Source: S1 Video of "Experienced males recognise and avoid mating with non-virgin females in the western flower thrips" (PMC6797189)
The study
The authors put one adult male and one adult female western flower thrips, Frankliniella occidentalis, together in a small arena and record how they behave, comparing individuals with different previous exposure to other thrips.

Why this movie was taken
It is an example of the mating behaviour observations. The male is 'experienced' (taken from a dense laboratory culture of both sexes); the female is virgin (reared alone in a tube). In the paper's photographs of such pairs the male is the smaller insect. The arena, 5 mm across and 1.5 mm high, is cut from dental modelling wax and sandwiched between a glass slide and a cover slip. Single view, colour video from a digital SLR camera on a stereomicroscope with fibre-optic light; no stain or fluorescent marker. Pairs were watched for up to 10 min or until they separated after copulating. No clock or scale bar is visible in the two frames seen; the frame interval, playback speed and any cuts are not stated.

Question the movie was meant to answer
How do the male and the female behave towards each other, what does each do with its body, and in what order?

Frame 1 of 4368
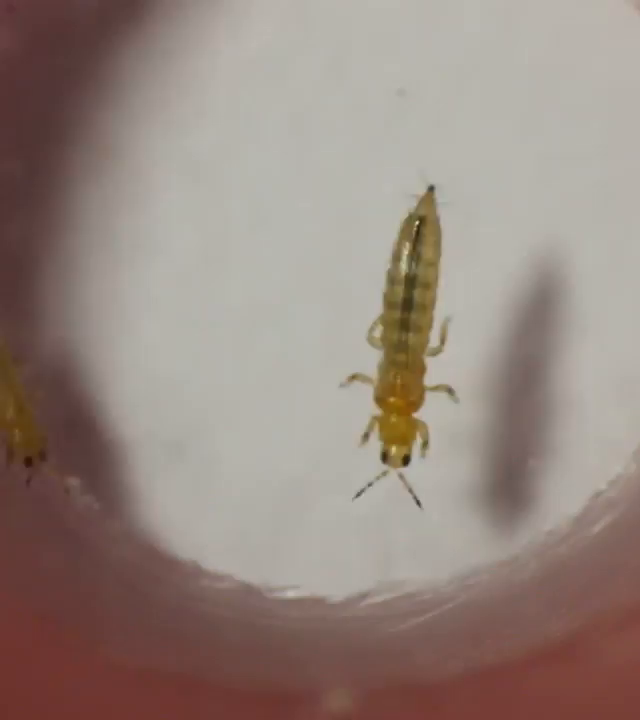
Two adult western flower thrips share this arena, and the pair has not yet made contact. The fully visible insect is probably the virgin female: her abdomen is broad and tapers to a pointed tip, as expected of a female carrying an ovipositor. The second, partly out of view at the wall, would then be the experienced male, although too little of him shows to compare size. The blurred dark shape beside her is a shadow, not a third insect.

Each sex brings sensory and motor equipment to the encounter. Segmented antennae detect odour and touch, legs grip or kick, and a flexible abdomen must align the genitalia. In other work on this species, males release an aggregation pheromone and carry cuticular compounds that act on contact. A male typically mounts, then twists his abdomen under the female's; an unwilling female may raise or flick hers. Unfertilised eggs become sons, so a virgin needs sperm only to produce daughters.

The experiment asks how previous exposure shapes approach, acceptance and resistance. For now she stands with legs splayed, antennae spread forward, wings folded along her back and abdomen extended straight, showing no evident courtship or defence. A single frame cannot tell whether either is walking or has detected the other.

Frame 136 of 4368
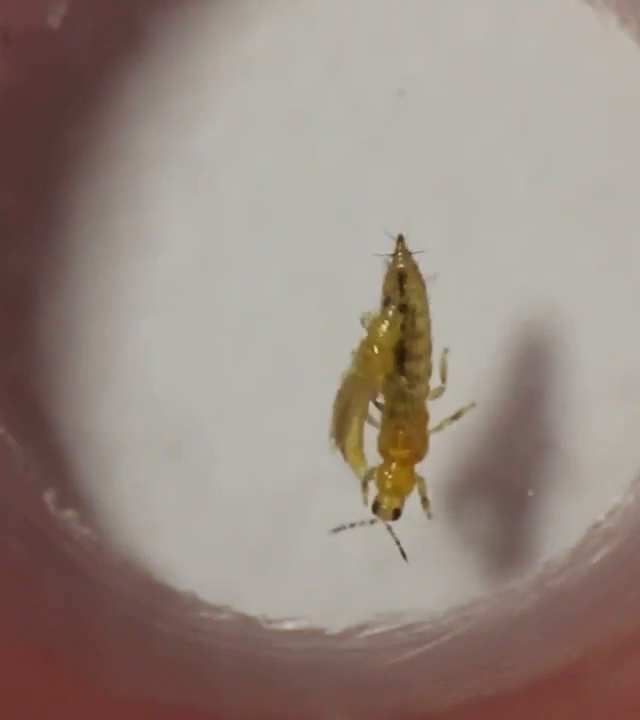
The male has found the female and climbed onto her from the front. Seen whole, he is clearly shorter, slimmer and paler, which supports the earlier sexing. He walks along the wall with antennae forward, turns in to cross her head, and moves back over her thorax. He now lies along one side of her abdomen, facing her tail, with his abdomen curved back toward her forebody.

The turn toward her could be guided by odour, sight or chance in so small an arena. Once they touch, his antennae and feet can probably sample her cuticular compounds, which may help keep him on her.

She holds her ground: her legs shift little, one antenna swings sideways, and her abdomen stays extended, with no clear raising or flicking. That may be acceptance, or simply no response yet. This is mounting, not copulation: he is reversed and would probably have to turn around before his abdomen tip could reach under hers.

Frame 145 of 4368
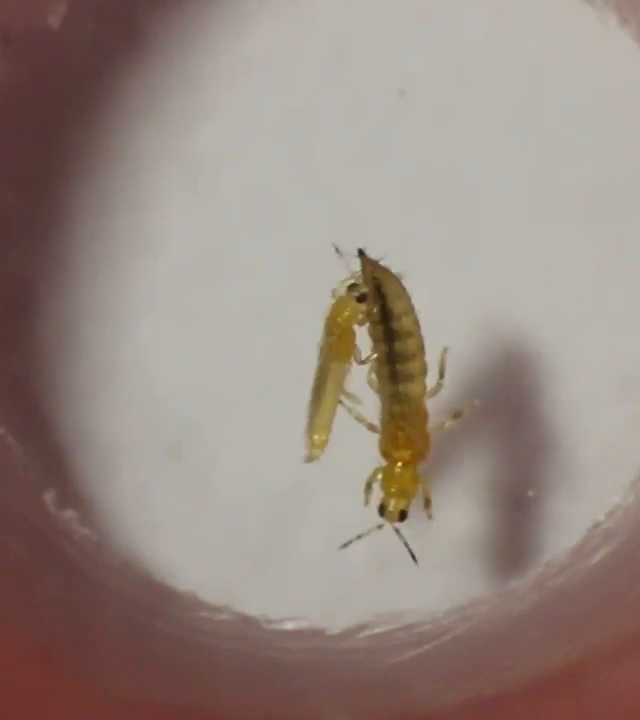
The female now responds to the male. She bends the rear of her abdomen toward his side, while her head, thorax and most of her feet stay put. The bend appears within a few frames and is then held, so it comes from abdominal muscles, probably those shortening one flank, rather than from walking.

Over the same brief interval the male goes from lying partly on her back to standing alongside her. His body has straightened and moved away by about as much as her tip moved. His head still presses against her rear flank and a leg reaches toward her, so he has lost the mount but not contact.

Her sweep probably pushed him aside, which would be a first sign of resistance and makes the earlier "no response yet" outdated. He could instead have stepped off, with her bending in reply to his touch. Whether she also raised the tip is hard to judge from above. He still faces her tail, with no genital contact.

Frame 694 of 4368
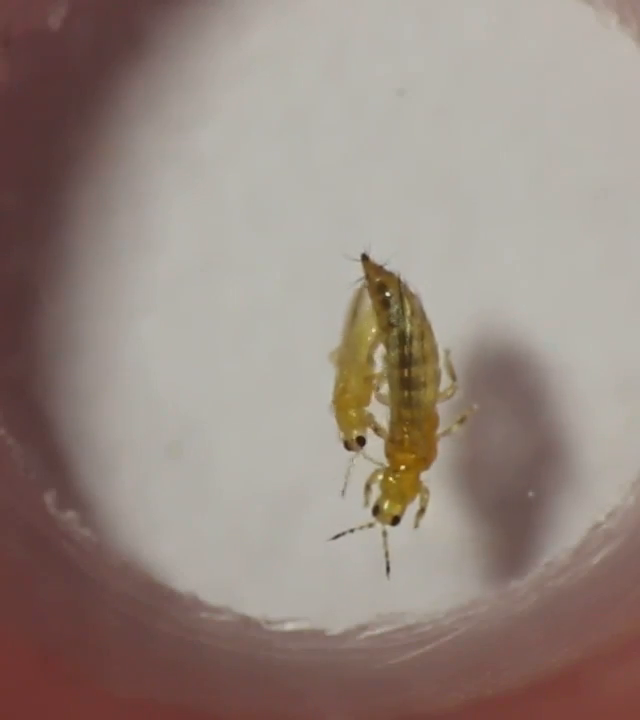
The male climbs back onto the female, turns around and is now probably copulating. He gets his forebody over her back while his abdomen sweeps outward, and within about 16 frames of standing beside her he faces the same way as she does, his head over the side of her thorax. His abdomen already arches away from his folded wings and curves in beneath the rear of hers, which would bring his terminal genitalia to her genital opening, near the base of the ovipositor. Her body hides the junction, so coupling is inferred and sperm transfer cannot be seen.

He then slips down onto her flank, his tail still tucked. From there his middle leg strokes her abdomen and his antennae probe her thorax, in bouts broken by pauses. In other work on this species such stroking fills about half of copulation and might apply a chemical that deters other males (PMC8282879); this movie cannot show its effect.

She keeps her feet planted and waves her antennae at first. Her abdomen tip sways by up to about a tenth of her body length soon after he turns, then steadies, still bent toward him. With no walking off or clear flick, the earlier reading of resistance is weakened: the bend may have been accommodation, or resistance that ended quickly.

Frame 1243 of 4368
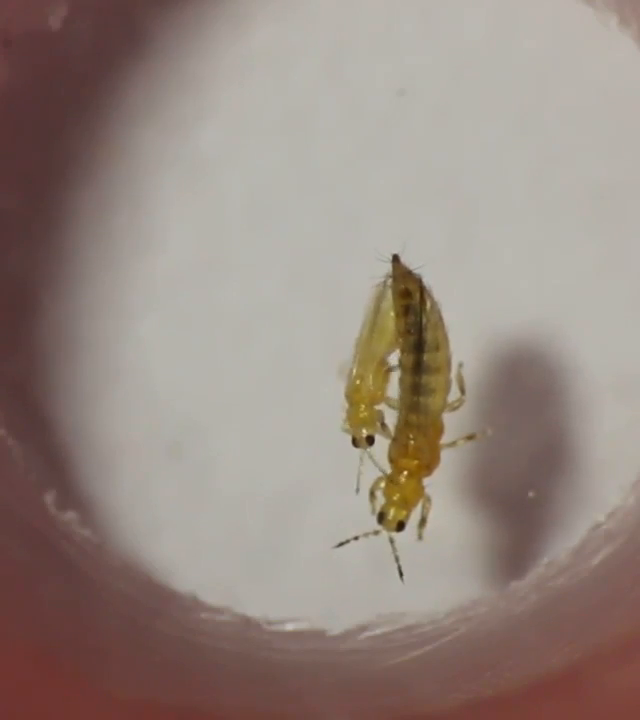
The pair stays together, and the way they move now strengthens the case for copulation. The female holds nearly still for most of the interval, but the male does not: his middle leg keeps stroking her flank and his antennae shift over her thorax, in bouts separated by full pauses. In onion thrips, males also stroke through much of copulation, with pauses (PMC8945011). Late on, she partly straightens her abdomen, swinging its tip away from his side while her head shifts only slightly. His rear end travels with her tip instead of being left behind, as expected if their genitalia are joined, although the junction remains hidden.

His forebody stays beside her, separated by a gap that his legs and an antenna bridge, so the abdominal link probably does much of the holding. A long hold would allow time for sperm transfer, which cannot be seen.

Her far-side middle foot takes a new hold as she straightens, but she neither walks off nor flicks. Relaxed flank muscles or a small postural adjustment could explain this; it is too slow and slight to read as resistance or as the start of separation.

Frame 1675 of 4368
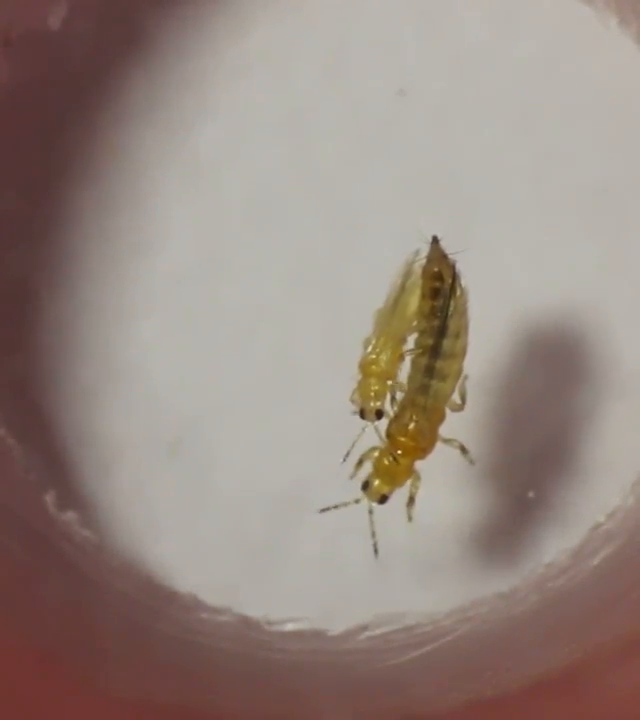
The pair remains in its copulatory posture, and near the end it shifts as a unit. For most of the interval the female hardly moves her body, while the male still strokes her flank with a middle leg and shifts his antennae in bouts, so he goes on supplying touch, and perhaps contact chemicals, long after coupling. Then the female moves backward by roughly a tenth of her body length and pivots, her head swinging toward the male's side and her tail away. Her far-side legs take up new positions, so this involves stepping, unlike the earlier straightening of the abdomen alone.

The male moves tail-first with her and turns the same way. His abdomen stays tucked beneath the rear of hers and his head stays level with her thorax. That matched movement again fits joined genitalia, helped by his legs on her flank, although the junction is still hidden. As the larger insect she probably drives the shift, but he may be stepping too.

She could be adjusting her footing or becoming restless. With no flicking and no gap opening at the tails, one small step back does not show resistance or separation.

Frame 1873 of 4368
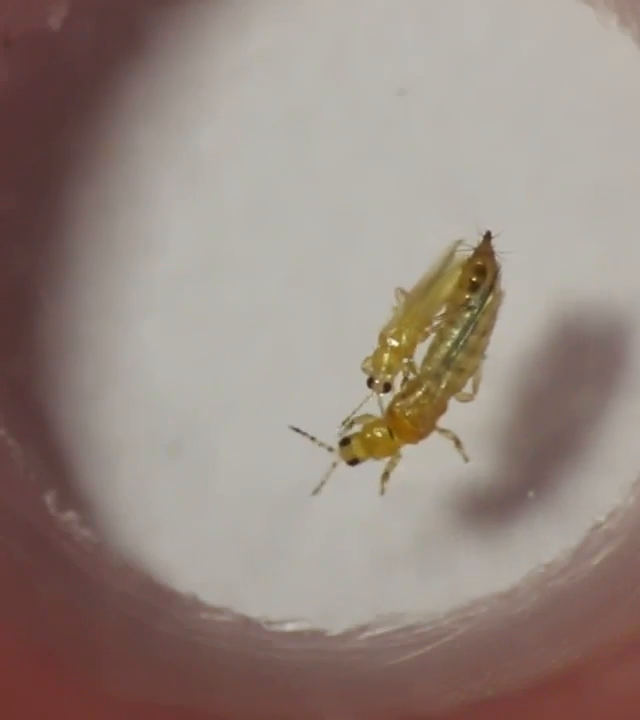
The female turns further toward the male's side, and the male turns with her, so the pair still behaves as one coupled unit. After small back-and-forth shifts, her turn builds in steps: her tail swings away from his side while her head swings toward it. By the end she also bends sharply at the front of her thorax, so head and forelegs point well off the line of her abdomen. This adds flexion of the forebody to the earlier whole-body pivot.

Her far-side middle foot stays almost in place while her foreleg is reset, so she is pivoting rather than walking away. The male's rear follows her tail, his abdomen still tucked under hers, and his antennae now reach her front legs. A hind leg spreads outward on his free side, probably bracing him.

She may be growing restless, starting a turn, or responding to his touch. With no flick and no separation, resistance is not shown, and the genital junction stays hidden.

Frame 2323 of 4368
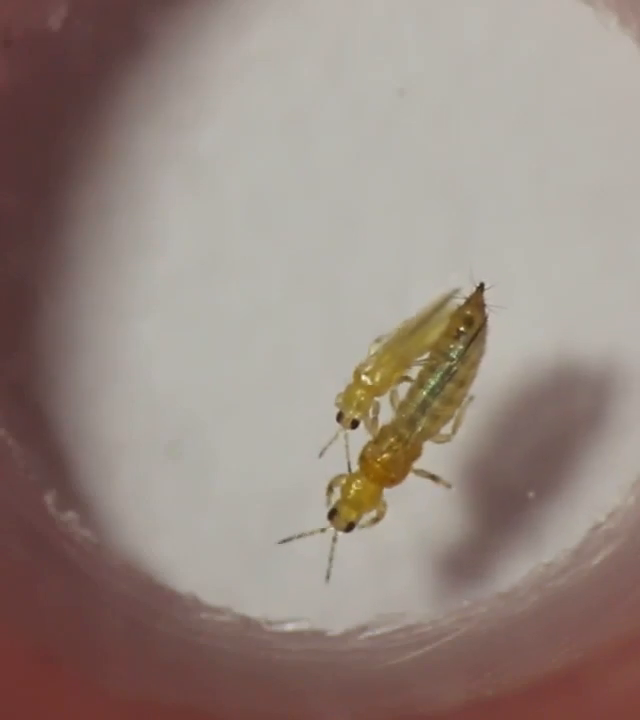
The pair stays in its copulatory posture while the female shifts their footing. She pivots further toward the male's side, swings partly back, pivots again more strongly, then returns. Between turns she steps forward, ending roughly a fifth of a body length ahead. The pair then settles, with only small adjustments, and the sharp bend at the front of her thorax largely relaxes, leaving head, thorax and abdomen closer to one line.

The male follows each swing and advance. His rear stays beside hers while his forebody opens a slightly wider gap, bridged by his legs and an antenna. Following in both directions, despite this loose contact in front, again fits joined genitalia, although the junction remains hidden.

The reversals argue against the earlier suggestion that she was starting a sustained turn. Restlessness or bracing against his attached weight could explain them; she still shows no clear flick or separation, so they are not evidence of effective rejection.

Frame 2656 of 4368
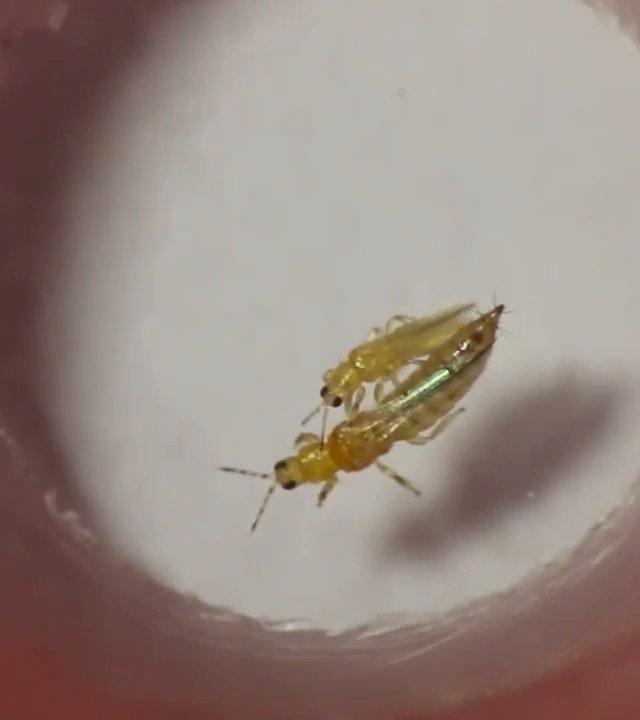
The pair remains in its copulatory posture, and the female again steers it. She first swings her head slightly away from the male's side, then pivots back toward it and keeps going, so her abdomen ends about 20 degrees round from where it began. Her head and prothorax turn further than her abdomen, bringing back part of the bend at the front of her thorax. Her far-side foreleg and middle leg take new footholds, so she is stepping round rather than only flexing.

The male turns by a similar angle in both directions. His rear stays against hers while his legs and one antenna bridge the gap to her thorax, and a hind leg on his free side stays bent outward, probably for support. This again fits joined genitalia, still hidden from view.

Turning toward his side, rather than pulling away, gives no sign of rejection. Restlessness, or crowding by the nearby wall, could explain it, and the slow pivot shows no flick or uncoupling.

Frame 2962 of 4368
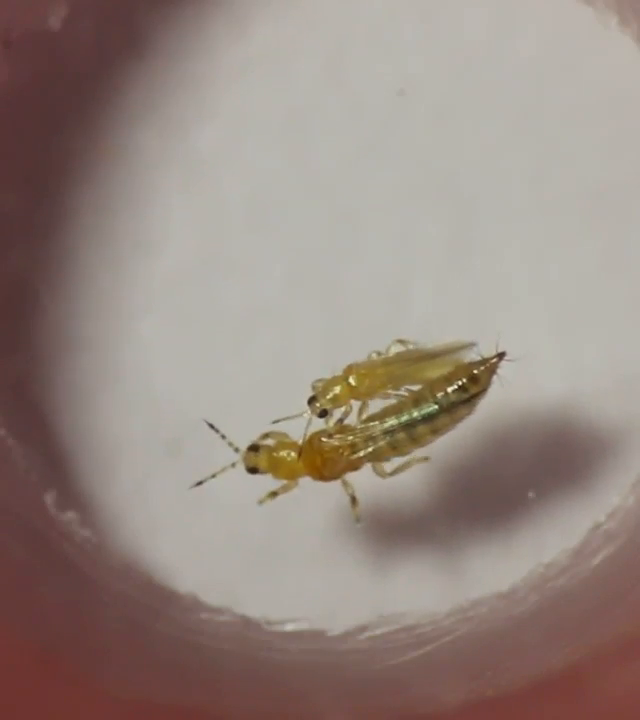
The pair stays in its copulatory posture while the female rocks it to and fro. She swings her head away from the male's side, returns and turns strongly toward him, swings most of the way back, then turns toward him again. Her abdomen ends only about 10-15 degrees round from where it started. Her far-side middle foot takes a new hold, so her legs are repositioning as well as her trunk flexing.

The male follows every reversal and turns by a similar angle. His rear stays beside hers, and one antenna keeps reaching her thorax, which could give him touch or contact-chemical cues. His free-side hind leg stretches outward during one swing, then folds again, probably for balance. Such repeated following further supports a genital link, still hidden from view.

Repeated reversals make crowding by the wall a weaker explanation for her turning. Restlessness or a mild attempt to loosen him remains possible, but she does not clearly flick her abdomen or break away.

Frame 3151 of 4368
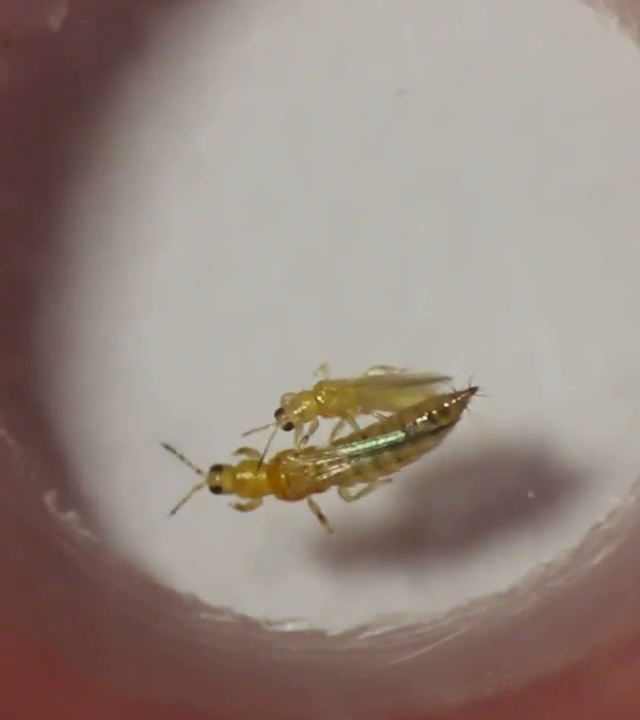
The pair stays in its copulatory posture, and the female ends with a small advance rather than another round of rocking. At first she leans only slightly toward the male. Then she straightens the bend at the front of her thorax, swinging head and prothorax nearly 30 degrees away from the male's side while her abdomen turns by about 10 degrees. She holds this straightened line briefly, then bends back toward him and shifts forward, ending roughly a sixth of a body length from where she began. Her far-side middle foot stays planted through the swing and takes a new hold only near the end, so most of the swing is thoracic flexion and stepping comes later.

The male turns by about as much as her abdomen does and far less than her forebody, so his head is left further from it. He also follows her advance, keeping his rear beside hers. That difference suggests the main link is at the rear, probably joined genitalia, still hidden. She could be restless or adjusting her footing; she shows no clear flick or separation.

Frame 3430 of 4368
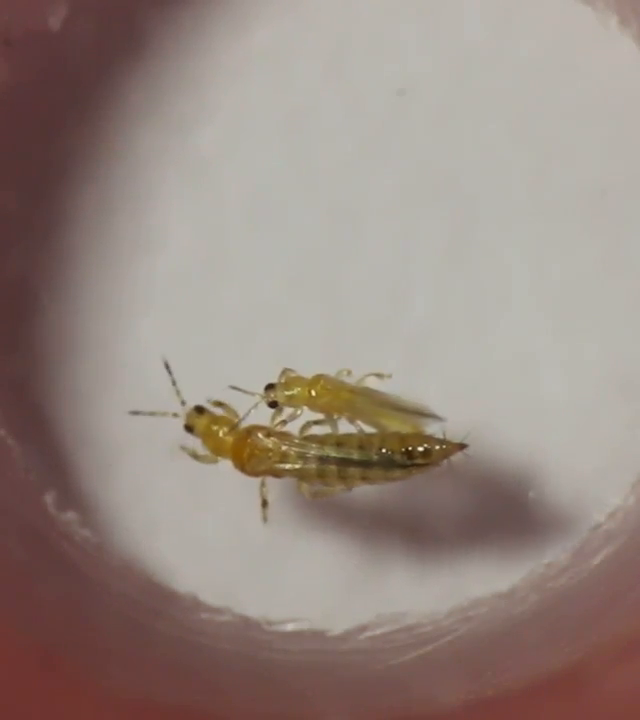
The pair stays in its copulatory posture, and the female resumes swinging to and fro, ending turned toward the male's side. She first straightens her forebody away from him, as in the last interval, with little turn of the abdomen. She bends back, pivots stepwise toward him, partly reverses, then turns again. Her abdomen ends about 20-25 degrees round from its start, and the strong bend at the front of her thorax has returned. Her far-side middle leg is reset along the way, so stepping and thoracic flexion both contribute.

The male turns only slightly with her forebody swing, but follows the later pivots by nearly as much as her abdomen turns. His rear stays against hers. This repeats the earlier contrast and again points to a main link at the rear, probably joined genitalia, still hidden.

Her repeated cycle fits restlessness, or mild attempts to loosen him. She still shows no clear flick or uncoupling, and he keeps an antenna on her.

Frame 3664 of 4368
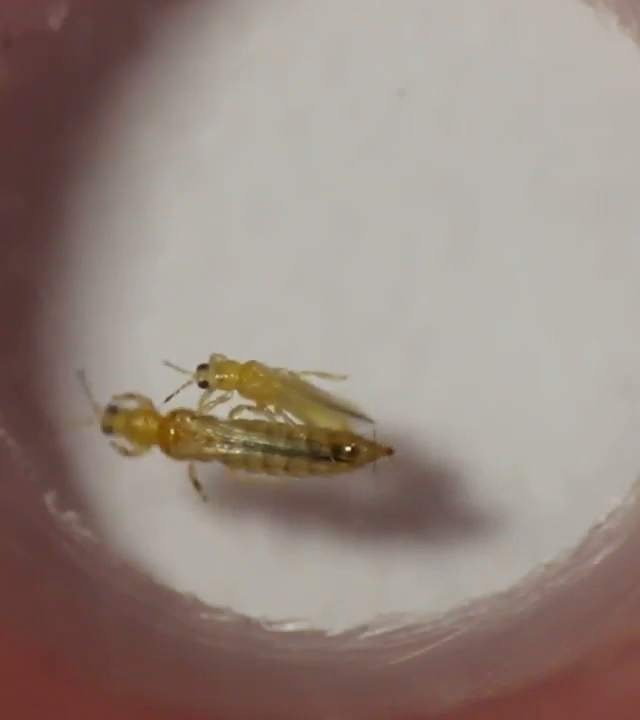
The pair stays in its copulatory posture, but the female now walks as well as rocks, carrying the male about a quarter of her body length toward the wall. She turns toward his side, straightens, turns again more strongly, then straightens once more, while most of the advance builds in steps after the first cycle. Her far-side middle foot is repeatedly reset, so legs drive the progress and thoracic flexion adds the swing.

The male advances by a similar distance, his rear staying beside hers and his abdomen still curved beneath it. Her last straightening leaves his forebody further out; his near legs still bridge the gap, but his antenna no longer clearly touches her. Staying together with this weaker contact in front again supports a genital link, still hidden.

Her walking could be restlessness or an early attempt to move off; no flick or uncoupling shows. Her head ends blurred, perhaps because she moved quickly or tilted her forebody out of focus.

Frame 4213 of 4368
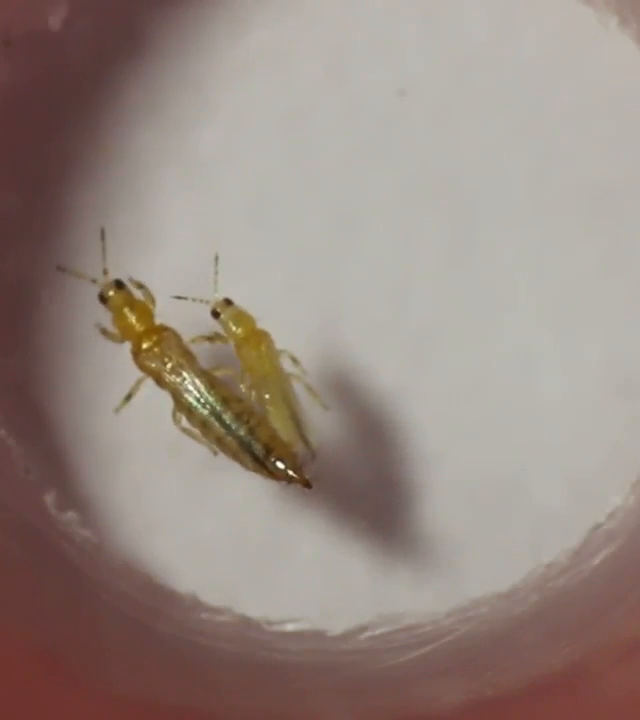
The pair stays in its copulatory posture while the female makes one of her largest turns so far. Having walked toward the wall, she pivots stepwise toward the male's side, swings partly back, then turns again, ending with her abdomen about 35-40 degrees round. Her body also shifts by roughly a fifth of its length and her far-side middle foot takes new holds, so stepping carries most of the turn.

The male turns by a similar angle, his rear staying beside hers. His antenna reaches her forebody midway, so the earlier loss of contact was temporary. By the end his forebody stands further out, with his foreleg bridging the gap and a free-side hind leg spread, probably as a brace. Holding at the rear while the front opens again fits joined genitalia, still hidden.

Her turn leaves her heading more along the wall, so the barrier may have redirected her walking. Restlessness, or early effort to loosen him, remains possible, but no clear flick or uncoupling shows.

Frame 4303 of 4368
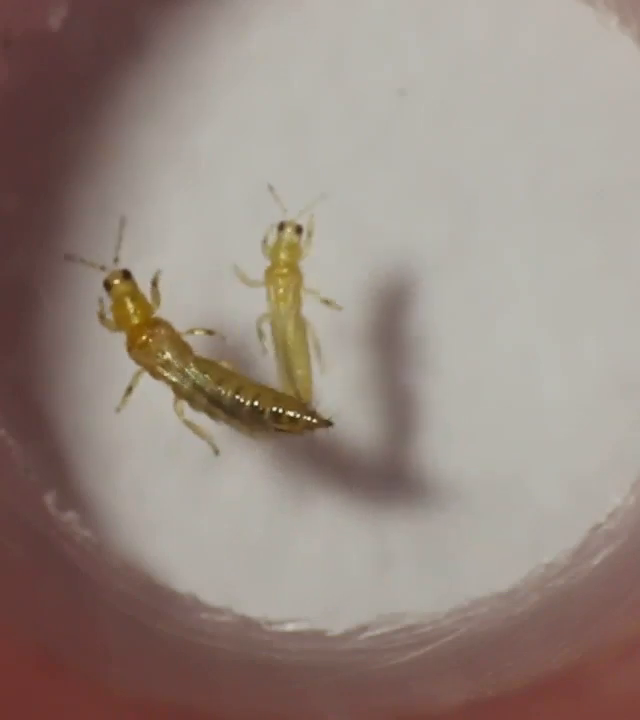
The male now pulls away from the female, apparently beginning to separate, and he drives this movement where she steered most earlier ones. He holds nearly still beside her at first. Then he swings his head and antennae away, turns his body outward by about 25-30 degrees, and finally steps forward. His legs lose their hold on her flank, and the pair opens into a V joined only at the rear.

Her abdomen follows him. Its tip shifts about a fifth of her body length in his direction, and its near flank rolls upward, exposing the segments beside her folded wings. Her far-side middle and hind feet stay planted, so bending and twisting of the abdomen, not walking, account for this. His traction probably draws it across through still-coupled genitalia, the strongest evidence yet for that hidden link, although she could be bending actively too.

He may be finishing copulation and trying to uncouple; sperm transfer remains unseen. Her earlier restlessness did not end the pairing, and she shows no clear flick now.

